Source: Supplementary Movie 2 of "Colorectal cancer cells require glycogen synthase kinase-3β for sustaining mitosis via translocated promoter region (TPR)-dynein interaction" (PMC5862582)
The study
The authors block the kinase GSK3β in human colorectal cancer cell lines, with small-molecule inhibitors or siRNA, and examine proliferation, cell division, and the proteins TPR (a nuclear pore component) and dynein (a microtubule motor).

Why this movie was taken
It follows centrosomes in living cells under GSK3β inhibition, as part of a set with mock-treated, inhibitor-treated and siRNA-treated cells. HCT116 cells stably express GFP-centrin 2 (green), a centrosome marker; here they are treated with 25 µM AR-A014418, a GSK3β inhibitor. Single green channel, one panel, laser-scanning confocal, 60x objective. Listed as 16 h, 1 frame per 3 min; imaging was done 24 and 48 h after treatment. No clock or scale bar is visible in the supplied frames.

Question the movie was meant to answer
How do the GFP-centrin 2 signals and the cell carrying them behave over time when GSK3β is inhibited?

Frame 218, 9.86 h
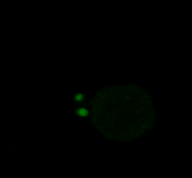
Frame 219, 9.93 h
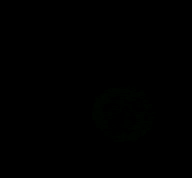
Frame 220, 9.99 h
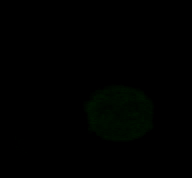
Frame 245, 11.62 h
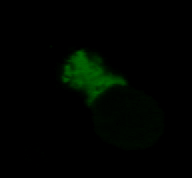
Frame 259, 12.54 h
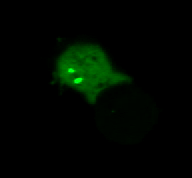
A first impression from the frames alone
The contact site orbits the rounded cell in one direction, by about 100 degrees. Seen in frames: judged by eye from the sheets, the contact lies at about 130 degrees around the rounded cell at 11.4-11.6 h, about 100 at 13.65 h, about 80 at 14.5 h and about 67 at 15.1-16.0 h. The bright bodies at 9.86 h (about 170) and the small bumps or bridges at 9.99-10.97 h (about 165 to 150) lie on the same path. The rounded cell's centre wanders little. This supports reading the 9.86 h bodies as first glimpses of the neighbour. It also shows travel around the cell, beyond the pivoting in the notes. Established knowledge: epithelial cell doublets can rotate persistently through polarised actomyosin. Inference: this may be a rotating doublet, or a migrating cell crawling over an inert round one. The rounded cell's foci do not show whether it turns too.

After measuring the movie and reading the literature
A neighbour cell swings around a rounded cell
In one pair of cells in one movie of drug-treated colon cancer cells, a bright neighbour attached to a rounded cell swings about 60 degrees around it in one direction and turns with the contact; the cause is untested, and ordinary crawling by an attached cell is the likeliest.

The limits come first. This is one pair of cells in one movie; none of four other movies opened shows a comparable swing, there is no comparable undrugged pair, and the motor cannot be tested in a single green section.

Late in Movie 2 a GFP-bright cell comes into the section, joined by a broad foot to the dim rounded cell that the movie follows. The first reader saw the contact orbit by about 100 degrees in one direction. It does travel, but about 60 degrees. Continuous contact exists from frame 241 to 312 and moves from 125 to 65 degrees. One of eleven 6-frame steps runs backwards, and the largest smoothed reversal is 4 degrees. The contact stands still for about 17 frames, swings, fastest at 1.9 degrees per frame in 275-292, then slows. The earlier 40 degrees rest on isolated blobs in scattered frames between 218 and 235, which may be the neighbour's processes but are not a tracked contact.

Focus is unstable, so I compared steps at large section changes with other steps: the jumps add scatter but no direction. In the fast phase the neighbour's centroid moves about 53 pixels and the rounded cell's centre about 5, which argues against field drift.

Two bright foci in the neighbour turn with the contact, from 130 to 72 degrees, in 21 selected frames of 40. The neighbour thus seems to turn as a body with one side kept towards its partner; the selection was post hoc.

Does the rounded cell turn too? The evidence is mixed. Its texture shows no net turn in the fastest phase, but points to turning in the same sense as the contact in 258-275, and its foci wander and later also shift in that sense. I cannot exclude it.

I infer a motile neighbour crawling past or around a rounded partner (about 55%). Passive swinging of a detaching neighbour (about 22%; it later leaves the plane) and a true two-cell rotation (about 17%) remain open.

Movie 4 has the only comparable pair; it turns about 20 degrees, largely while blebbing. Nothing can be said about GSK3beta.

The source paper uses these movies for centrin foci moving back and forth before death. The passages read do not mention the neighbour, and Figures 2 and 4 show no live imaging. Rotation of attached cancer-cell pairs is well described: MDA-MB-231 doublets turn in about two hours, with reversals, and colon cancer colonies also rotate. What remains is one slower, partial swing: a modest new case of a known kind.

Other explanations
1) Passive swing of a tethered, lifting or detaching neighbour (flow or failing attachment): about 22%. For: from 293 it shrinks to a column at the contact and leaves the plane. Against: slow, smooth, one-way motion over tens of frames. Not separable from crawling with this file.
2) Actively rotating doublet, both cells turning: about 17%. For: one-way net motion; the texture result in 258-275 and later foci go the same way. Against: the rounded cell's centre hardly moves in the fast phase, texture rotation is 0 in 275-292, and only a sixth of a turn is seen between slow periods.
3) Focus or tilt artefact: about 5%. For: z is not controlled; residual correlates 0.26 with section area. Against: focus jumps carry no directional bias.
4) Field drift or rotation: about 1%. Against: the neighbour's centroid moves about 53 px while the rounded cell's centre moves about 5. A faint object at lower left stays in place by eye in 213-246 only.
Drug effect: untestable, one pair and no matched control.

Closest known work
Nearest, PMC8491951 (opened, keyword passages): MDA-MB-231 pairs 'almost invariably' rotate, about 7 turns in 900 min, with abrupt reversals; adhesion plus self-propulsion is sufficient in their model. Same: two attached cancer cells, in-plane turning of the pair. Differs, and all that is left as new: one slow partial swing (17-22 deg/h, a sixth of a turn) of a neighbour about a rounded cell that hardly moves in the fast phase.
PMC9943890 (opened, passages): human colon adenocarcinoma T84 colonies rotate persistently in one direction without confinement; whole colonies, not pairs.
PMC5624876 (opened, passages): entosis in adherent A431 and MCF7; passages returned describe no orbiting, and no engulfment is seen here.
PMC4686989 (abstract opening only): model of coherent angular motion under confinement.

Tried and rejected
Rounded-cell rotation from texture (polar correlation): the same-frame control recovered an imposed 10 deg, but frame-to-frame scatter is about 6-8 deg, and intervals disagree (241-258: 0; 258-275: -6; 275-292: 0; 292-311: -2), so it does not settle whether that cell turns. Focus tracks in the rounded cell: one runs 226 to 140 deg in frames 250-264 while the contact changes only from about 134 to 115, crossing the interior (radius 20 to 9 px); this may be centrosome motion, tumbling or different foci and is not a clean rotation readout. Counting the 218-235 blobs as the same contact was rejected. Frames 219, 281, 288 and 289 were excluded from centre fitting for poor fits. Searches for doublet rotation in HCT116 or under GSK3 inhibition returned nothing relevant, weak evidence of absence.

